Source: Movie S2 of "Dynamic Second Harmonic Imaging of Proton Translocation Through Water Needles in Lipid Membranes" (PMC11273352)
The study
The authors use label-free wide-field second harmonic (SH) microscopy, conductivity measurements and molecular simulations to study how protons cross artificial lipid bilayers.

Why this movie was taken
It follows one free-standing, horizontal membrane of 70:30 mol % DOPC:DOPS (unsaturated, unbranched lipids); no cells are present. Both sides start at pH 7.3 (50 mM KCl, phosphate buffer); HCl is added to the bottom side at about 10 min, bringing it to pH 4.1. A companion movie shows DPhPC:DPhPS. Right panel: SH image, black to red to yellow to white for rising intensity (0–50 counts), also converted to potential difference (0–190 mV). The signal comes from oriented interfacial water and needs asymmetry between the two leaflets. Left panel: plot of average potential per domain against time in minutes; the grey bar marks HCl addition and the black vertical line marks the current time. Scale bar 20 µm. Single exposures were 1 s; the related figure averages 20, but averaging in the movie is not stated.

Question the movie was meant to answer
Does the SH signal of the membrane change over time and space when a pH difference is imposed, and if so how?

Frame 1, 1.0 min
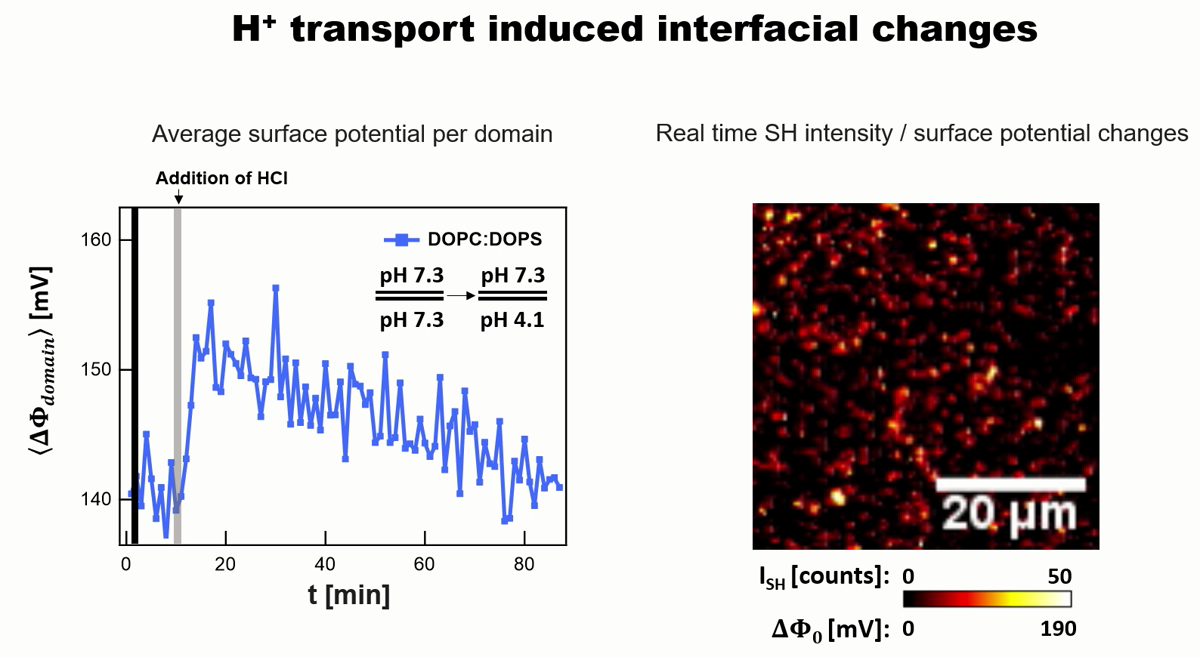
The membrane is at rest, with pH 7.3 on both sides and no proton gradient yet. It is a free-standing bilayer two lipids thick: DOPC carries no net charge, while DOPS headgroups are mostly negative at this pH. Those charges attract K⁺ and orient the nearby water. Second harmonic light comes from that oriented water, and water facing two identical leaflets points in opposite directions and cancels, so signal marks places where the leaflets differ in charge, ionization or hydration.

Most of the membrane is accordingly dark, yet scattered spots about a micrometre across suggest local imbalance even at equal pH. This particular image is a poor guide to how much, because the identical exposure recurs in the movie at 38.7 min and is about 30% brighter overall than the next resting views. Fluctuations in DOPS or bound ions between leaflets probably produce the patches, though at so few counts some may be photon noise. The plotted baseline, near 141 mV and varying by several millivolts, averages over domains, so it does not describe the whole membrane.

Acid on the lower side will test how the bilayer handles protons. They can protonate the lower DOPS headgroups, increasing asymmetry, and may also cross the oily core, which in other work is often attributed to transient water-filled defects or water wires.

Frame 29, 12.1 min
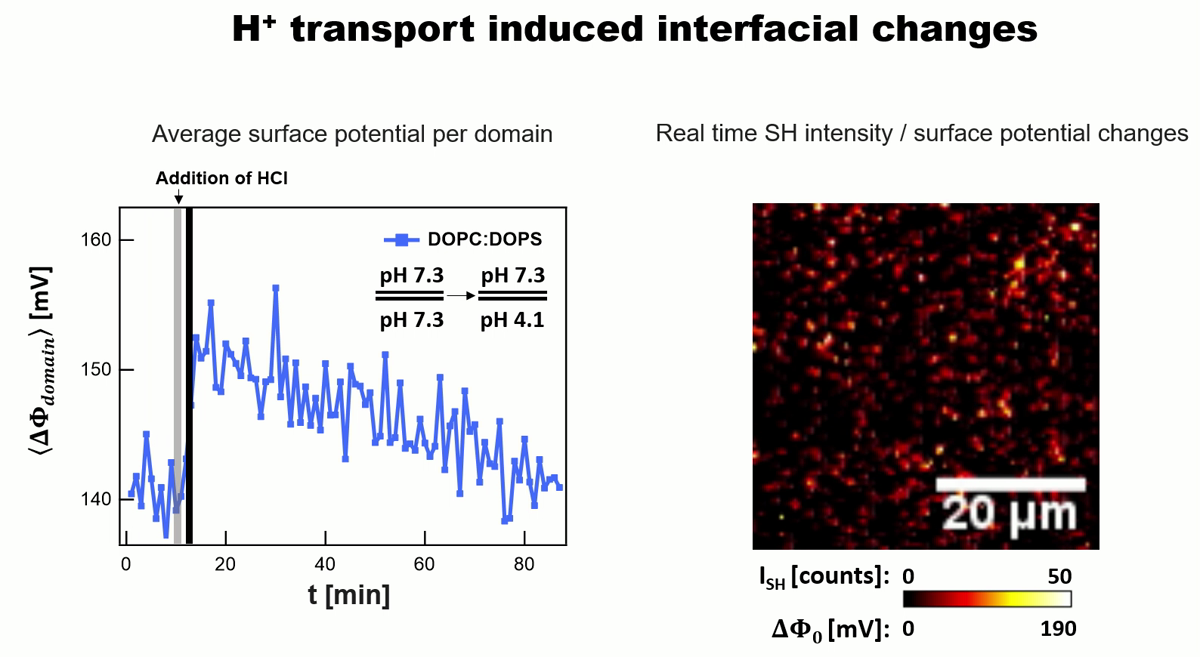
The lower leaflet has now met acid, and the membrane is just starting to become more asymmetric. Before HCl, its patches were renewed completely between views about 24 s apart. Strong spots, near or at the top of the scale and 1.5–2 µm wide, showed up in about a third of resting views (4.6, 5.0, 8.1, 8.5, 9.3 and 9.7 min among them), each at a new place. This favours short-lived local imbalances over fixed lipid domains, although noise is not excluded. In a related membrane with divalent ions, such water domains were about 1.5 µm across and lasted under half a second (PMC9814626).

After acid, the average per domain climbs from about 139 to 143 mV by 12 min and is heading steeply upward. That is still within the pre-acid spread of roughly 137–145 mV, and the total signal at 12.1 min lies only at the top of its resting range, so the image alone does not yet show a response.

Protons are probably neutralizing lower-leaflet DOPS carboxylates while the upper ones stay charged, so the two water layers cancel less completely. The lag of a minute or two probably reflects acid mixing and diffusing to the membrane. None of this yet shows protons crossing.

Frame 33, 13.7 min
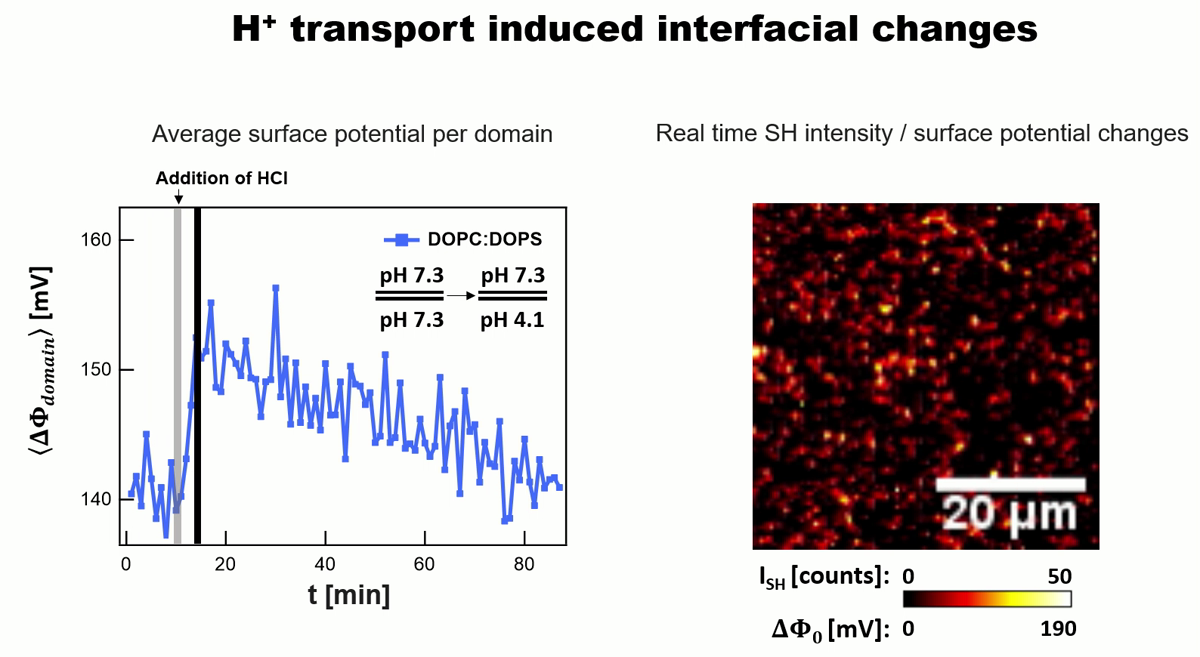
The membrane's response to acid now stands clear of its resting fluctuations: the average per domain climbs from about 143 mV at 12 min to 147 at 13 and roughly 152 near 14 min, above the pre-acid maximum of 145. The image agrees. At 13.7 min the total signal is about half again its resting level, and patches cover some 10% of the membrane instead of 4%, so acid has brought many more patches into view. The likeliest cause is still protonation of lower-leaflet DOPS. In other work the serine carboxylate has a pKa of about 4.4–5.5, and PS vesicles lose negative charge and dry out at pH 4 (PMC9775051), so pH 4.1 should neutralize many of these headgroups.

The patches look denser and partly joined, and somewhat more so in one half, but that half is slightly brighter on average throughout the recording, so this is not a local response. Two spots appear at 13.3 min, one about 2 µm wide and at the top of the scale, and both are gone by 13.7. They may be brief, strong local imbalances, perhaps where protons cross, but drifting lipid debris could look the same, and such spots were as frequent before acid. Protonation from below could explain the average rise without any crossing.

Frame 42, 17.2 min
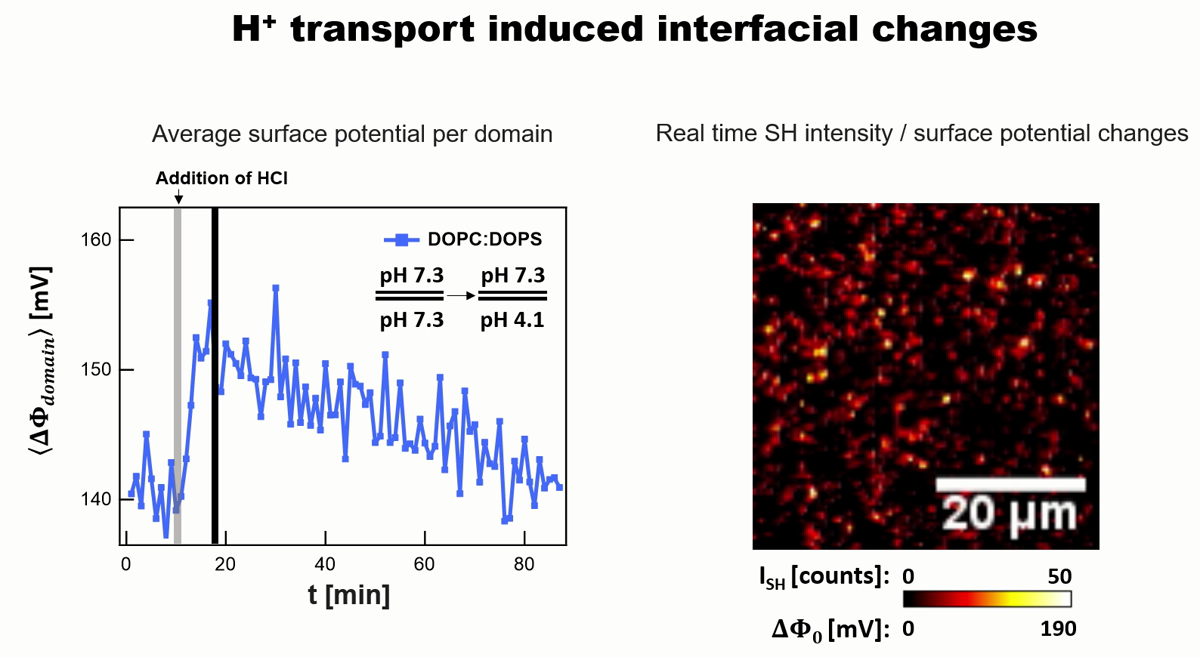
The fast phase of the acid response is over, and the membrane now holds a raised asymmetry. After the climb to about 152 mV, the average per domain stays near 151–152 through 16 min and touches 155 at 17, a last step no larger than the resting scatter. Lower-leaflet DOPS has probably come close to protonation equilibrium with the acidic buffer, so the earlier rise was likely paced by acid mixing. The plateau suggests that the upper leaflet has not caught up: any protons crossing so far are too few, or too well absorbed by the upper phosphate buffer, to erase the difference.

The patches keep reshuffling, and the joined, denser ones of 13.7 min have broken up by 17.2, so they were not a lasting structure. Intense spots appear at 14.5 and 15.3 min, each gone within about a minute. Brief proton crossing could produce them, as could passing lipid debris, but their timing alone cannot decide.

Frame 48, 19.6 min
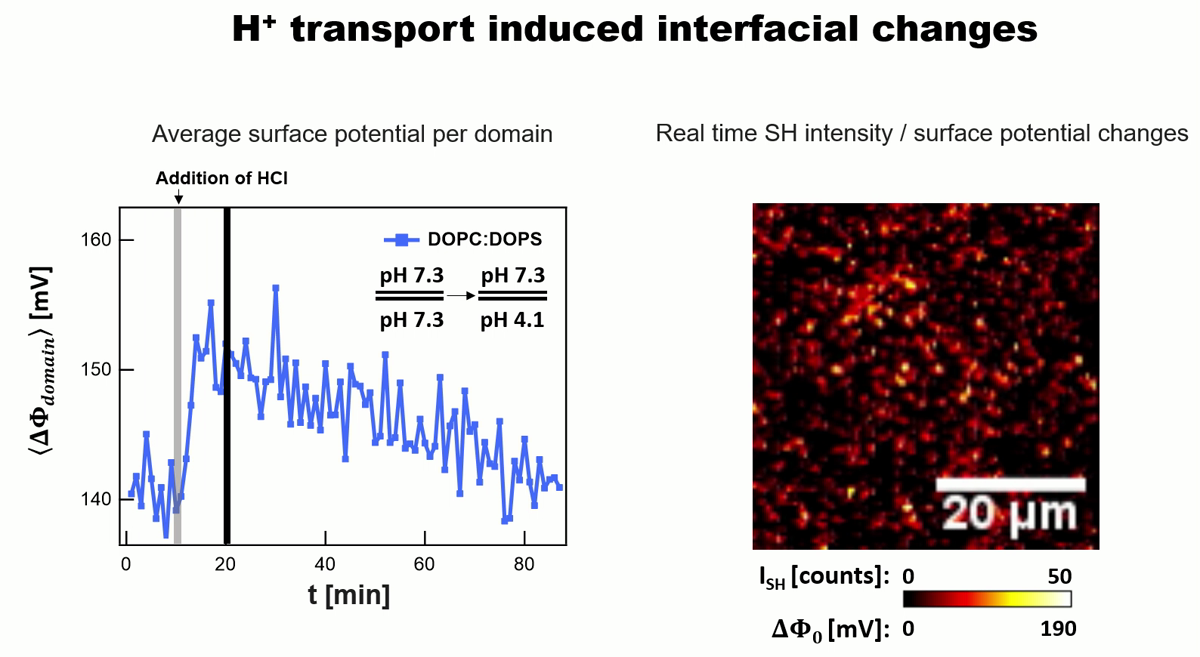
The membrane holds its raised asymmetry without building further. The average per domain falls from 155 mV at 17 min to about 148–149 at 18–19, then recovers to 152 near 20. The 155 was therefore probably scatter, and even the low points exceed the resting maximum of 145, so lower-leaflet DOPS probably remains more protonated than upper-leaflet DOPS. Any net proton crossing may also be self-limiting: each H⁺ that crosses alone carries positive charge upward, opposing the next unless other ions compensate.

A saturated spot about 2 µm wide appears at 18.0 min and is gone by 18.4, while the average is low, so such spots do not set the overall rise. At 19.6 min patches crowd into a region roughly 10 µm across that was not dense at 19.2. In other fluid bilayers lipids diffuse that far in seconds, so such rapid turnover is expected. Micrometre patches visible in a 1 s exposure would then need clustering or continual renewal, unless they are noise or debris.

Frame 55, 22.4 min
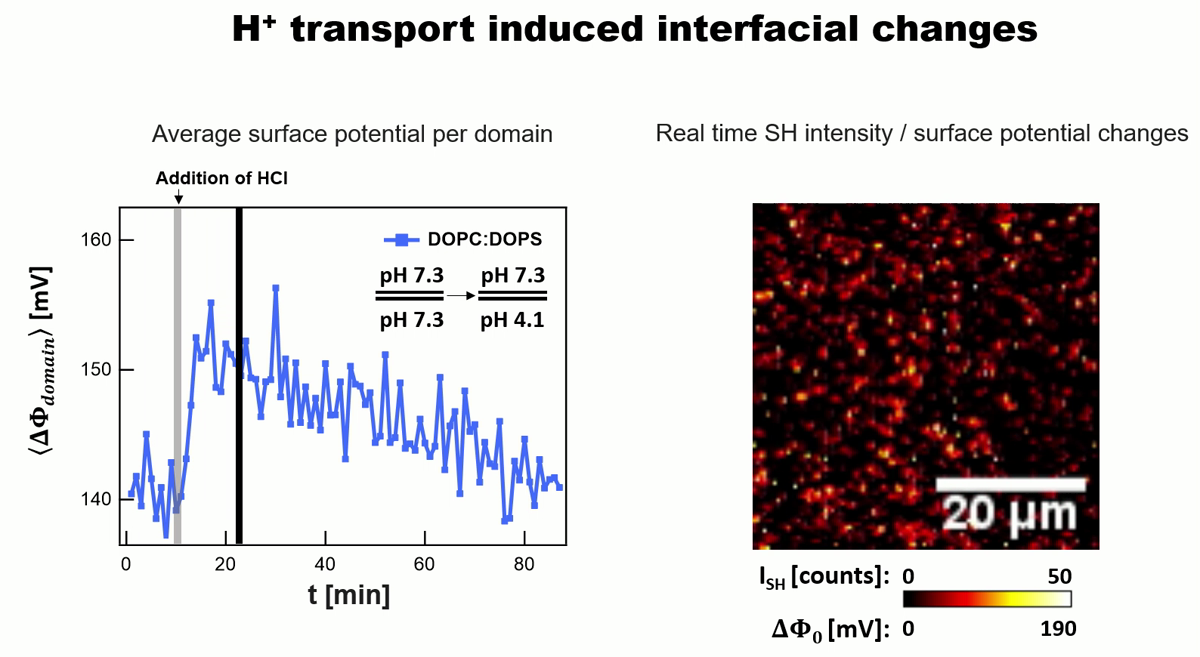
The membrane holds its raised asymmetry: the average per domain slips only from about 152 mV at 20 min to roughly 150 at 22–23, a drift smaller than the scatter, so no new phase is evident. Ten minutes after acid, the leaflets still differ. Lower-leaflet DOPS therefore probably stays more protonated, and neither proton crossing nor lipid flip-flop, usually slow in protein-free bilayers, has yet evened the leaflets out.

Beneath this steady average the patches keep turning over. The crowded region of 19.6 min gives way to two compact clusters nearby at 20.0, both gone by 20.8, and another loose cluster at 22.0 has dispersed by 22.4. No site stays bright, which argues against a fixed pore or lasting DOPS-rich domain as the proton route, though brief defects remain possible. The pinpoint, partly aligned spots at 22.4 min look too sharp for membrane patches and are probably detector or processing noise.

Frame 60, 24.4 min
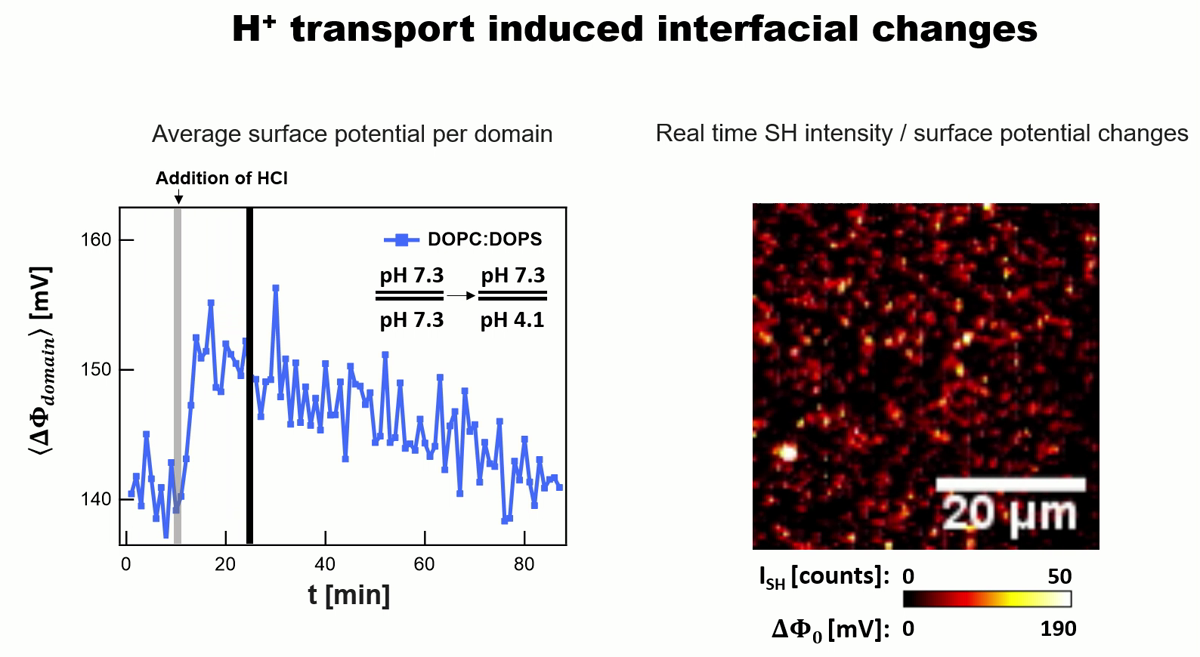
The membrane is still in its raised-asymmetry state: the average per domain rises from just under 150 mV at 23 min to about 152 at 24, within the scatter. Lower-leaflet DOPS therefore probably remains more protonated, with no sign yet that the upper leaflet is catching up.

Locally, strong imbalances come and go. Two saturated spots about 2 µm wide appear together at 22.8 min, some 25–30 µm apart, and neither site stays bright at 23.2; another appears far from both at 24.4. Such scattered sites suit random, brief events, perhaps clusters of defects where protons cross and alter nearby water and headgroups. A single water wire is only nanometres wide, so a spot this size would need many defects or a wider disturbance around one. Drifting vesicles or lipid debris remain possible, and their extra membrane would make the converted potential unreliable there.

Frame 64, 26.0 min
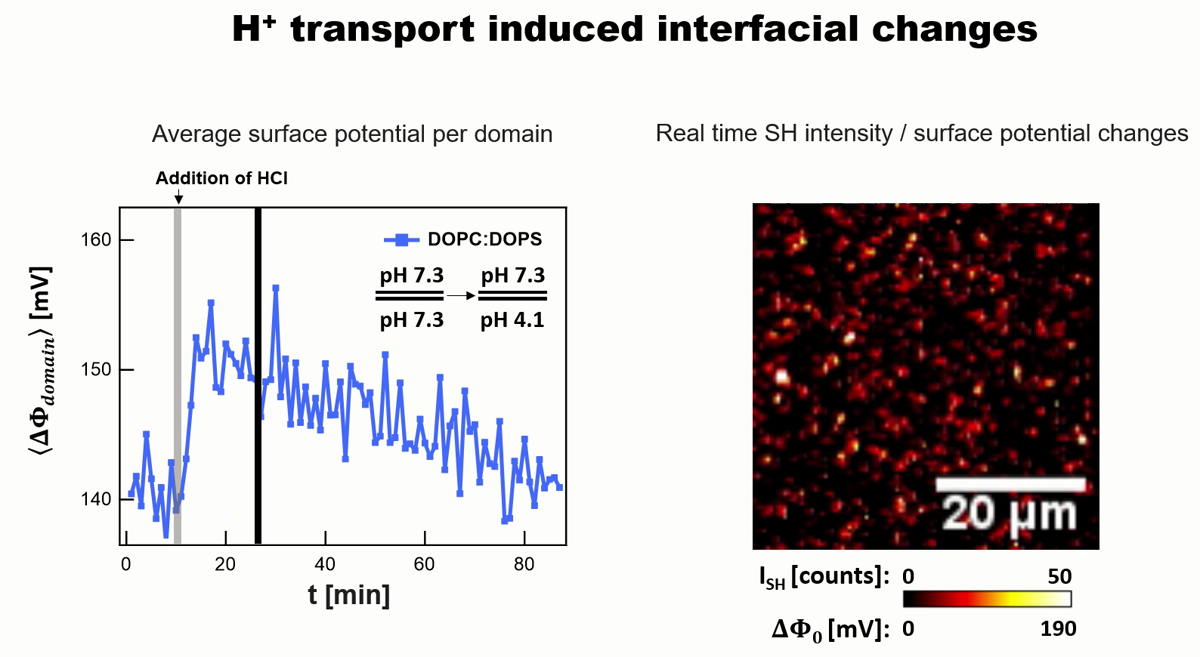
The membrane keeps most of its raised asymmetry, although the average per domain slips from about 152 mV at 24 min to roughly 149 at 25–26. That dip matches the one at 18–19 min and stays above the resting maximum of 145, so it does not yet show the leaflets evening out; lower-leaflet DOPS probably remains more protonated.

The saturated spot of 24.4 min is gone by 24.8, and no comparable spot appears until 26.0, when an intense one and a smaller companion light up about 10 µm apart. The larger lies some 10 µm from the 24.4 min site, so either a new local imbalance has formed or debris has drifted back into view. A loose group of patches at 25.2 min has also dispersed by 25.6. If protons cross at such spots, crossing is intermittent, but a strong spot also appeared at 4.6 min, before acid, so spots alone cannot be read as gradient-driven transport.

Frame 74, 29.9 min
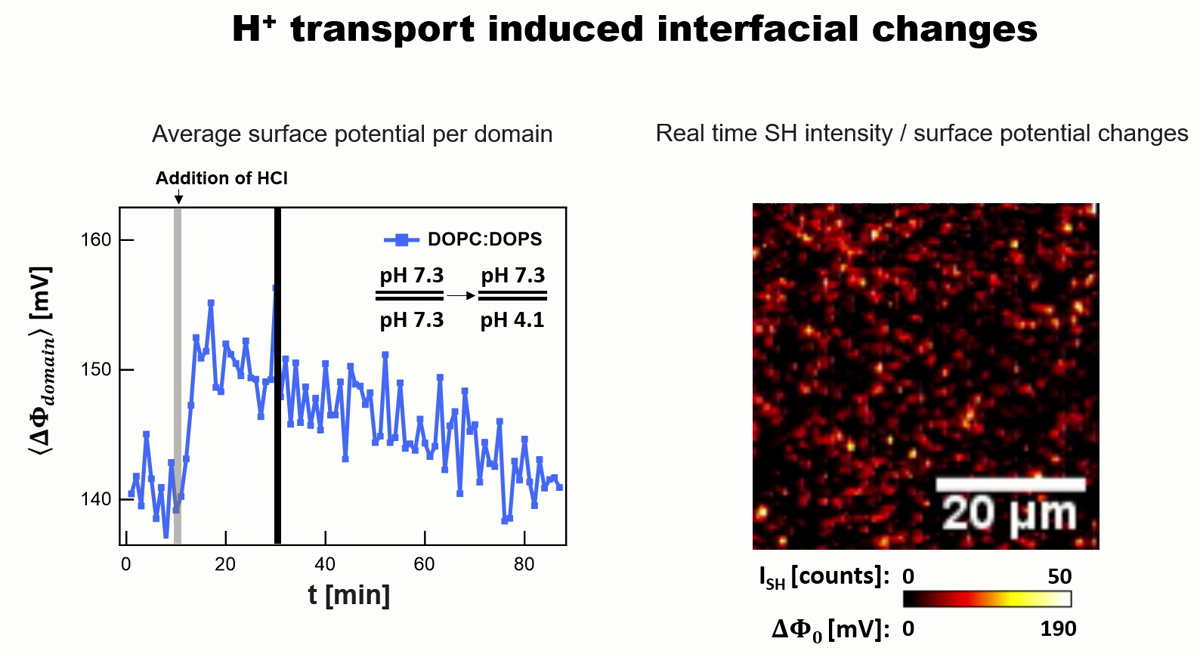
The membrane still holds its raised asymmetry, but the average per domain now swings more widely: from about 149 mV at 26 min it drops to 146–147 at 27, the lowest since the acid climb, then returns to 149 and jumps to about 156 at 30. The plotted next point is already back near 148, so the jump is not a new phase. With no further acid added, DOPS protonation across the whole lower leaflet is unlikely to surge and reverse within minutes; chance sampling of local fluctuations, or a brief burst of proton crossing, fits better.

The image favours no single hot spot as the cause. The intense pair of 26.0 min is gone by 26.8, a cluster about 10 µm long appears at 27.2 while the average is low and is gone by 27.9, and a strong spot at 29.1 has vanished by 29.9. What accompanies the jump is a widespread increase: at 29.9 min patches cover about 10–11% of the membrane, up from 8–9% at 29.1–29.5, with few strong spots. The number and area of ordinary patches therefore follow the average better than the bright sites do.

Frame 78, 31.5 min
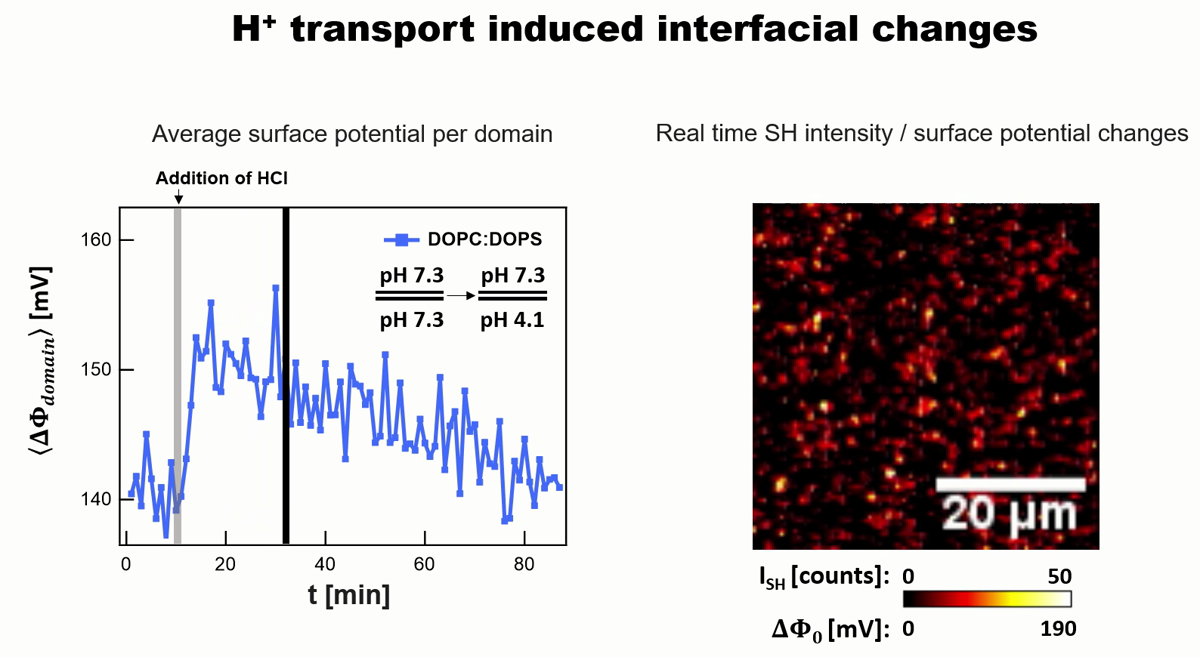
The membrane's brief surge reverses while its raised asymmetry persists: the average per domain drops from about 156 mV at 30 min to 148 at 31, then is near 151 at 32, still above the resting maximum of 145. Lower-leaflet DOPS therefore probably remains more protonated.

The widespread patches stay dense at 30.3 min and thin out by 31.1, when they cover about 7% of the membrane instead of nearly 11%. Strong local imbalances also appear: at 30.3 min a saturated spot about 2.5 µm wide, another at the field edge and several lesser ones stand out, and the large ones are gone by 30.7. One coincidence with the surge is little evidence that they caused it. Two more intense spots, some 6 µm apart, appear at 31.1 as the average falls and have faded by 31.5.

Free protons would spread over such a distance in about a millisecond, and lipids in about a second. If these spots are proton crossings, a micrometre-wide spot probably needs repeated crossing during the exposure; drifting debris remains an alternative.

